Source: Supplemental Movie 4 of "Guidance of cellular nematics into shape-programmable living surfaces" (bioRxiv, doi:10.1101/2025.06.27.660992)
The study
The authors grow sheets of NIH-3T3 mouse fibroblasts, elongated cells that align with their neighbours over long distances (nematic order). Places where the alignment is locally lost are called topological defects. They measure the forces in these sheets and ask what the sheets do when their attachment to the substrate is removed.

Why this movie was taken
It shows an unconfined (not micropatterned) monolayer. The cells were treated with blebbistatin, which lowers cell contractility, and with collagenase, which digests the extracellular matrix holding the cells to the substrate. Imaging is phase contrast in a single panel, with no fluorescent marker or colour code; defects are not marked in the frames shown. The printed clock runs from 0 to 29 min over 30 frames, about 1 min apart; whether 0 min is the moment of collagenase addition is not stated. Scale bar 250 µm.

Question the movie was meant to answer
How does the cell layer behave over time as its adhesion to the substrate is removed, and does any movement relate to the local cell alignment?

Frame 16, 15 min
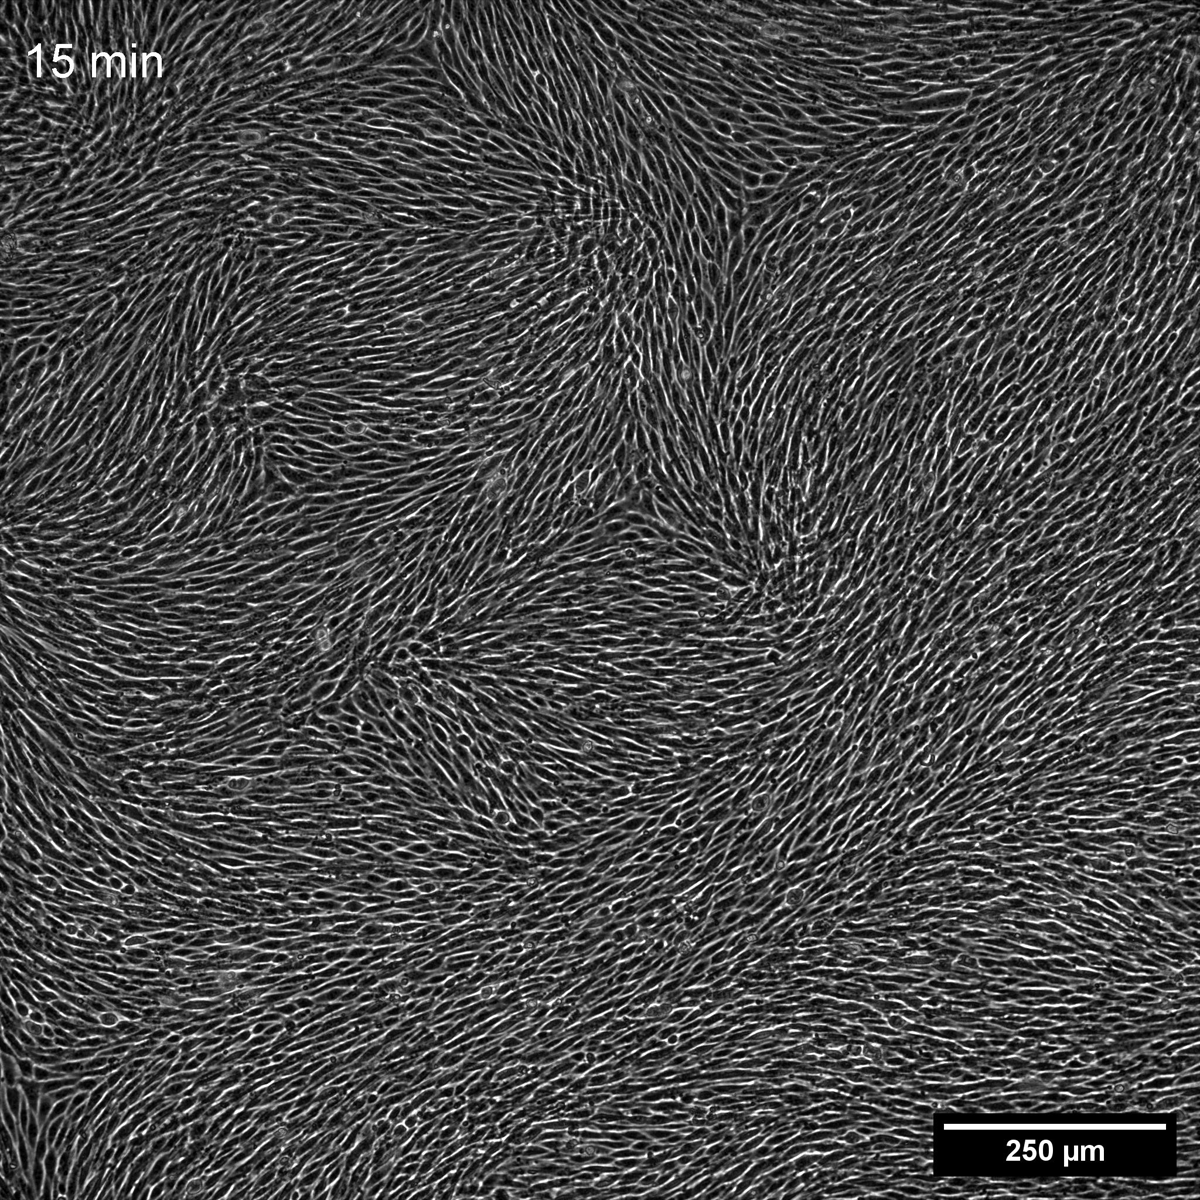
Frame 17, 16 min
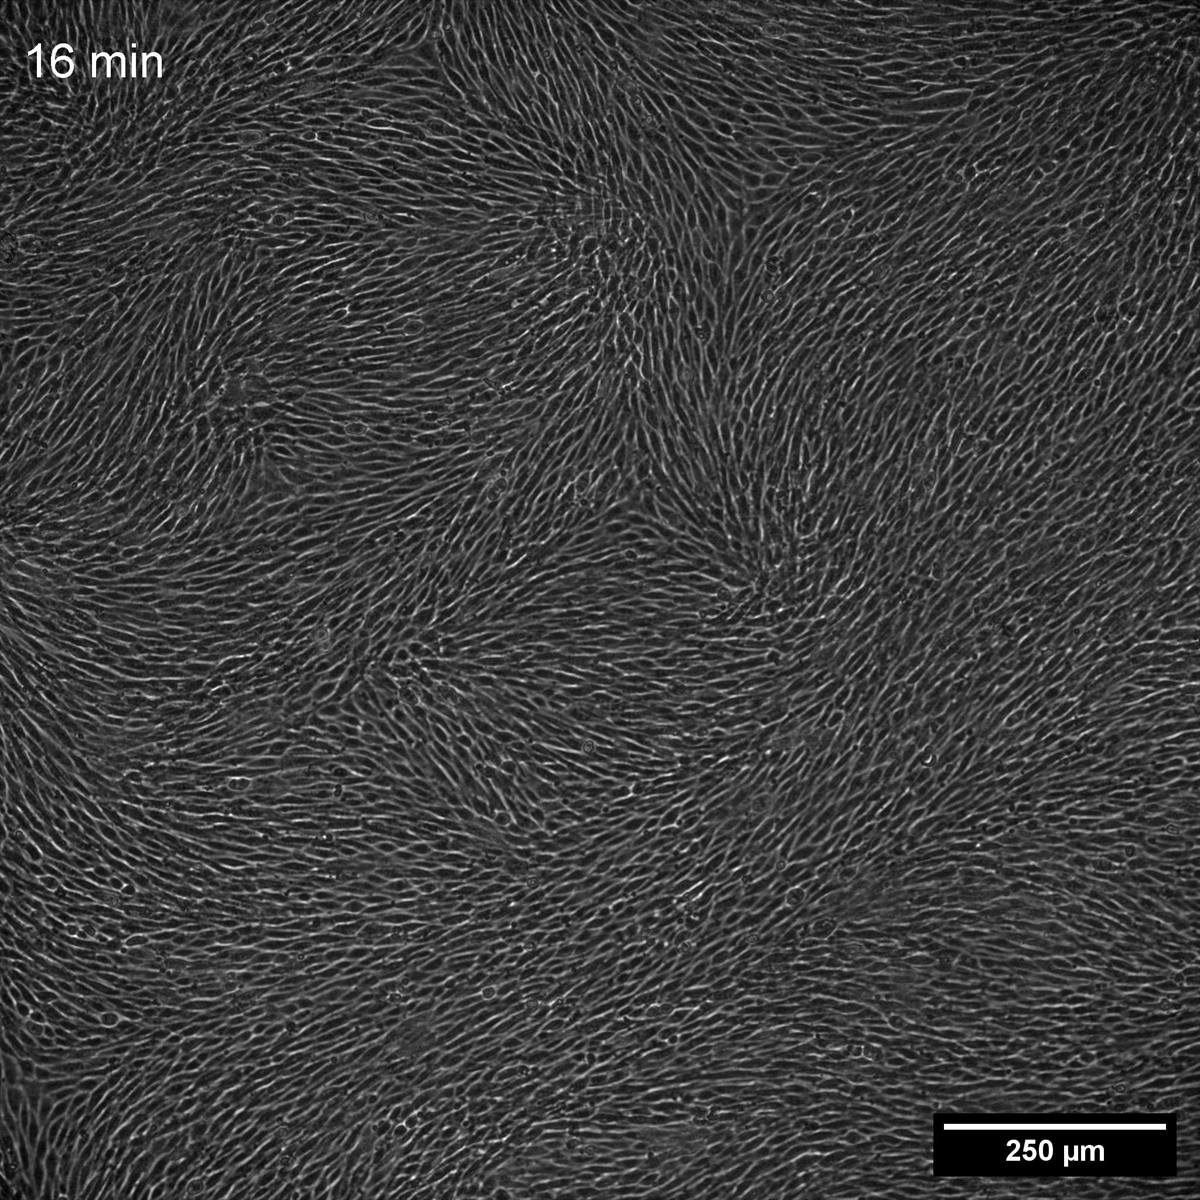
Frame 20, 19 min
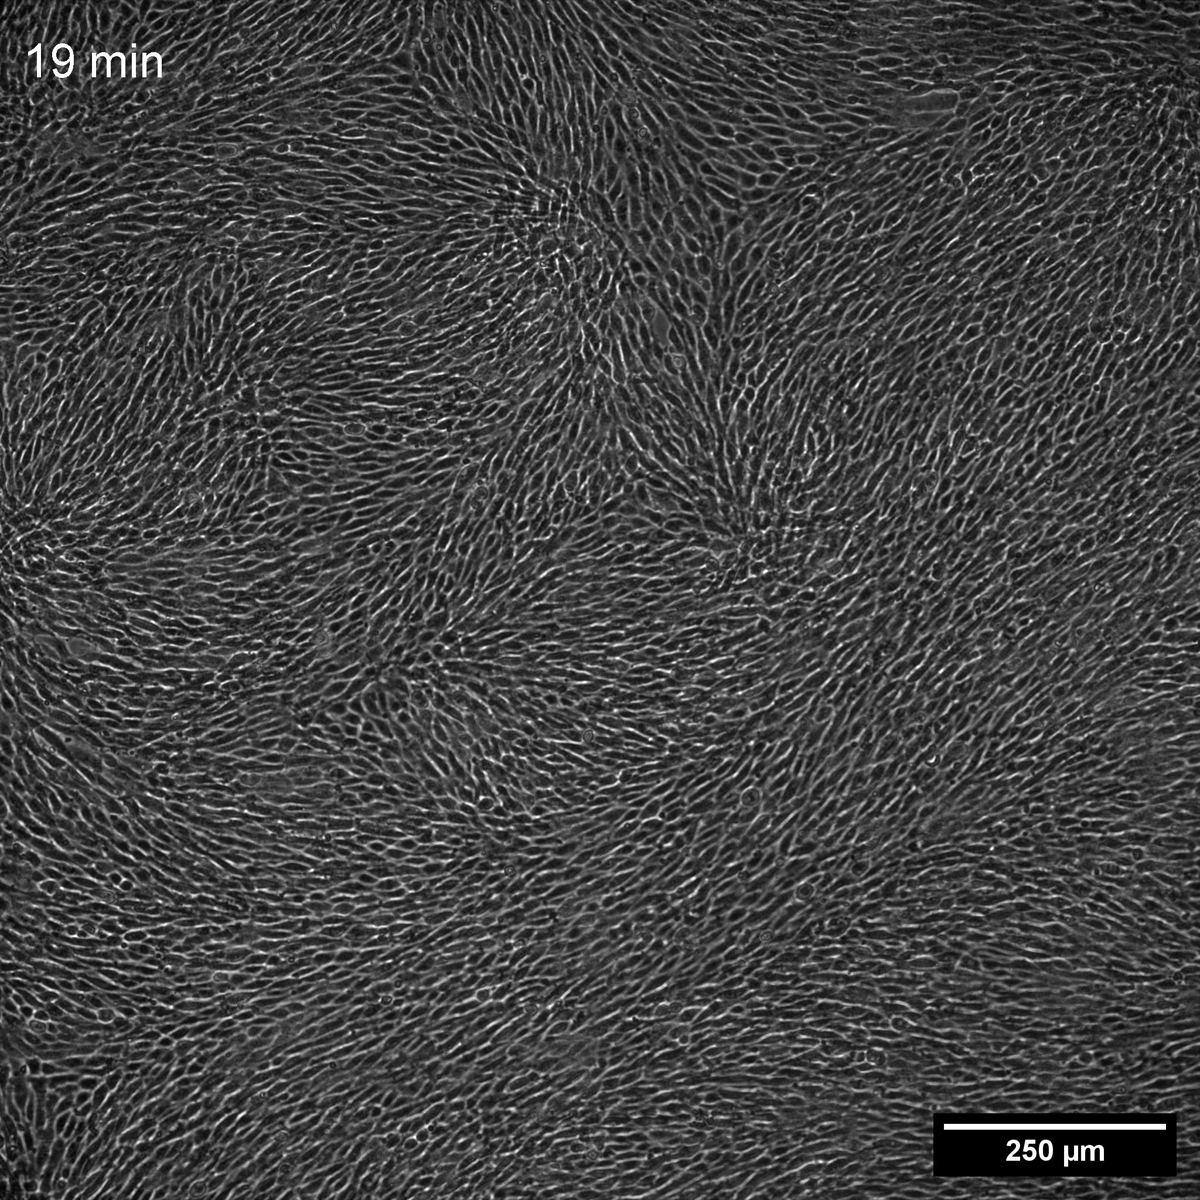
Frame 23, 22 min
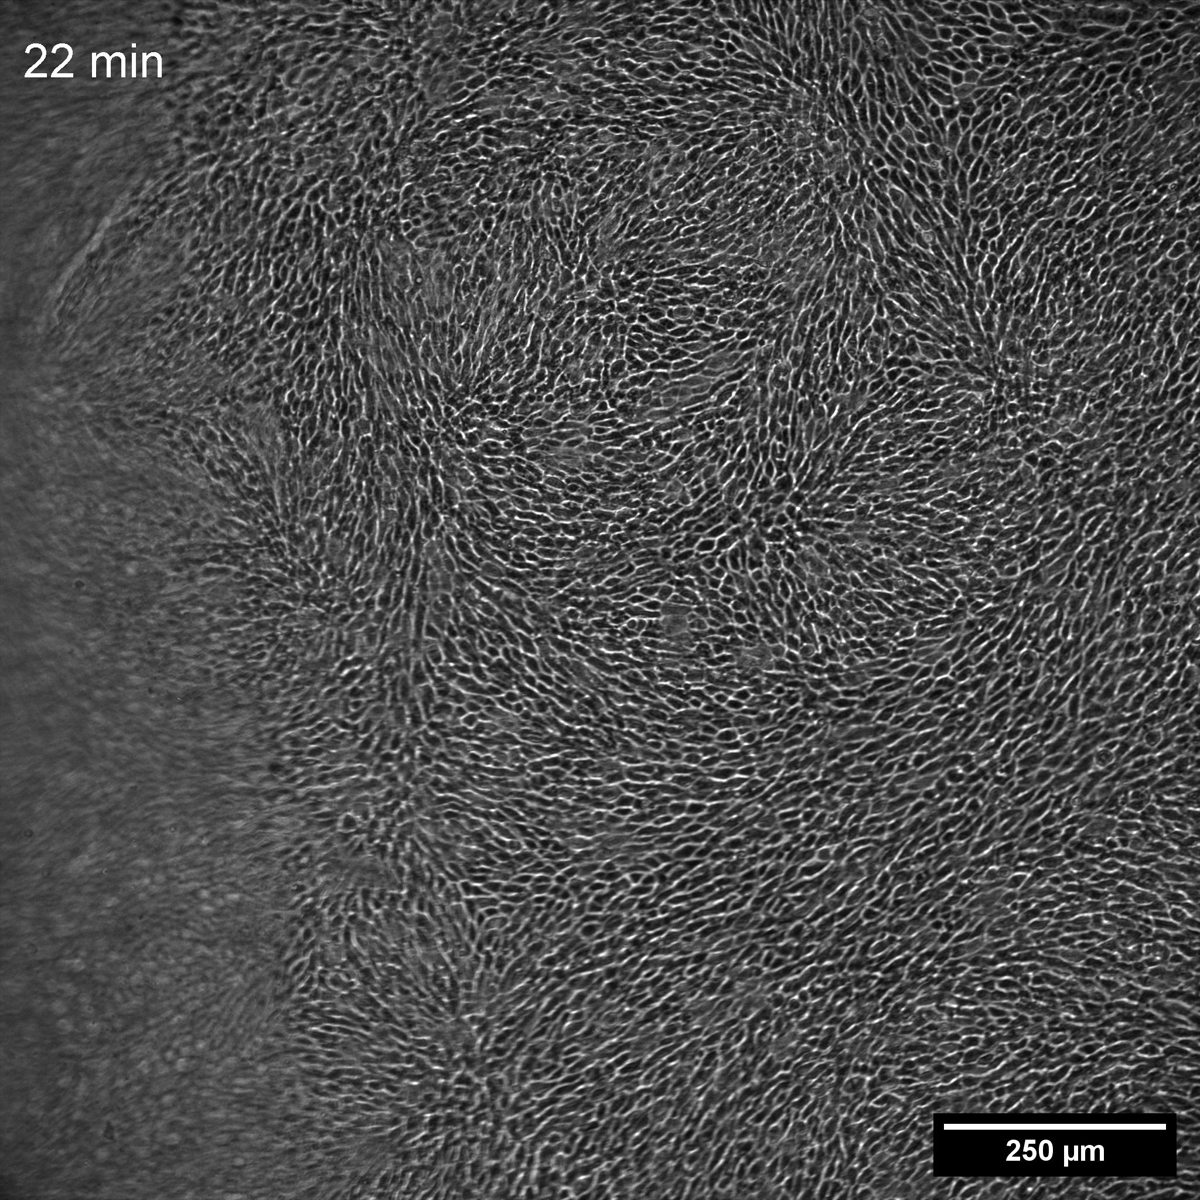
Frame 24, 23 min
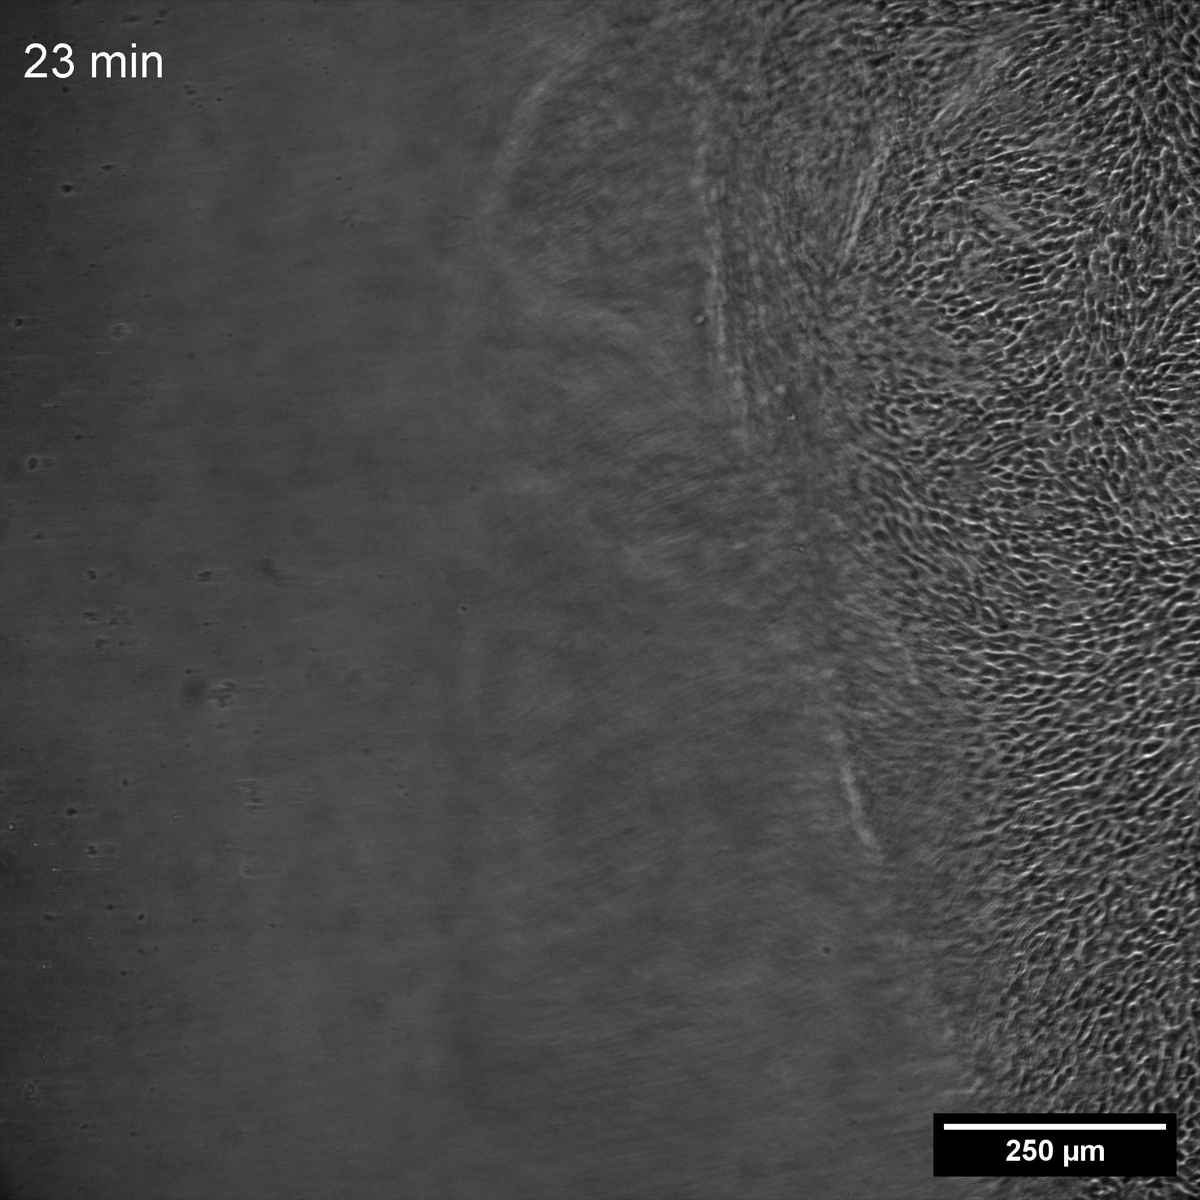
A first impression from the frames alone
Strong axial shortening of cells despite blebbistatin. Spindle cells become shorter and broader, and the sheet shortens along its cells by roughly 10% by 21 min (from the notes). If myosin II were fully blocked, active contraction should be weak. The force may come from elastic recoil of stretched actin or intermediate filaments, from unblocked myosin, from other crosslinked actin structures or from membrane tension. A less obvious option is that liquid added near 16 min diluted the drug, so that myosin partly recovered. The frames cannot tell these apart.

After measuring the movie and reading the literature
Detached fibroblast sheet shortens along its cells
In one movie, a fibroblast sheet losing its attachment shortened about 12% along its cells and widened about 10% across them in six minutes, although a drug that weakens contraction was present; the authors already report such contraction and say some contractility remained.

What could not be tested comes first: nothing in these movies separates residual myosin from elastic recoil, and the reader's timing test fails here because attachment is lost gradually while the rate is measured.

The observation itself is real, in one of one trackable unconfined sheet. Between 15 and 21 min the sheet shortened to 0.883 of its length along the cells (within-sheet 95% CI 0.864-0.908) and widened to 1.10 across them. A shuffled orientation map gives 0.988 +/- 0.013 for the axial value, and the preceding 15 min give 1.007. A synthetic 3% stretch is recovered. The domain beside the central +1/2 head shortened to 0.84. It is not uniform: about 10% of points do not shorten and 19% do not widen, and an aligned band at lower right mainly widens. Image texture changed by the amount the tissue strain predicts (aspect x0.81 against x0.80), but texture also drifts beforehand and jumps when contrast drops at 16 min; cells were not outlined.

Three of three detaching islands shrink, one judged by eye. In the one whose long axis could be measured, that axis shortens first, but the short axis shrinks too, so widening does not repeat. In the one attached blebbistatin movie, cells lengthen slightly, which fits a need for detachment.

The puzzle, shortening despite blebbistatin, is largely answered in the source paper. It used 10 uM para-nitroblebbistatin, says basal contractility persisted, and plots tractions levelling at about a quarter of their starting value. It cites this movie for in-plane contraction aligned with nematic tension and plots loss of cellular anisotropy in islands. Full myosin block was never claimed. Dilution of the drug is unlikely by arithmetic, since collagenase stock is diluted 1 in 40, but the actual addition is not recorded.

The cause, residual tension along the cells with some elastic share, is inferred. Favouring an elastic share, sheets of the same cell line shrink on peeling after ROCK inhibition and actin drugs (PMC13274700). Not favouring it, the rate here rises from 0.55 to 3.5 %/min before levelling. The drug-free Movie 2 shortens at a similar rate just before tearing, with poor tracking, so these movies do not show how much blebbistatin slowed shortening.

What is left as new is only a set of strain numbers for one sheet. An early shear phase with little mean area change may simply reflect surrounding sheet still being held. The finding is ordinary for this system and already reported.

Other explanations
1. Almost all elastic recoil (25%). For: NIH-3T3 sheets still shrink on peeling after Y27632, mycalolide B, cytochalasin D or a freeze-actin mix (PMC13274700). Two of 2 measured islands slow down (area fits, tau about 0.8 min Movie 15, 1.9 min Movie 11). Against: those fits mix contraction, folding and rotation; active tension on an elastic sheet also slows; floating sheets keep residual tension; in this movie the rate rises rather than decays, though release is gradual.
2. Almost all residual myosin (15%). For: residual traction. Against: the peeling results above.
3. Dilution of drug by added liquid (about 2%). Stock 20 kU/mL to 500 U/mL is 1 in 40, so 10 uM becomes about 9.75 uM if stock was added directly. The actual addition in this movie is not recorded, so this is arithmetic, not a test.
4. Rounding or volume loss (about 10% as main cause). Field-mean area loss comes late, but height was not measured and local area changes are large.
5. Drift, refocus or tilt (under 3%). Drift gives no strain; tilt would not follow a director that turns across the field.
Against any simple drug story: without drug (Movie 2), the last trackable step before tearing is -1.13% along and -0.35% across per frame, 81% of points tracked. From the clock (22 frames in about 6 min) that is near -4 %/min, similar to the rate here, so these movies do not show that blebbistatin slowed the shortening.

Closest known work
Nearest: PMC13274700, 'Actuation of Cell Layers in Three Dimensions' (opened). Same: NIH-3T3 sheets contract more along the director (0.70) than across (0.49) on detachment; contraction survives ROCK inhibition and actin drugs; active share left open. Different: edges scratched, no collagenase or blebbistatin; final size of free sheets. Both axes shrink there, whereas this field widens across its cells early. Left as new beyond it and the source: only the along/across strain numbers for one unconfined sheet.
PMC4559901 (opened): severed stress fibres retract with myosin II isoforms suppressed or headless; single fibres.
PMC11090405 (opened): 3T3 cells keep small traction under 20 uM blebbistatin, from actin assembly; attached cells.
PMC4886532 (opened): IC50 of para-nitroblebbistatin.
PMC10019763, PMC4275901: search opening only.

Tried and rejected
Whole-frame correlation (fails once the sheet deforms), replaced by patch tracking. Texture coherence alone as proof (drifts and jumps with optics). Kinetic test of recoil against active tension in Movies 11 and 15 (plateau found, but area mixes contraction, folding and rotation). Movie 2 as a no-drug magnitude control (tears; tracking falls to 81%). Literature search on trypsin-induced retraction (nothing closer). Not run: shuffled null for across-axis strain, director-projected strain in islands, outlining of single cells.

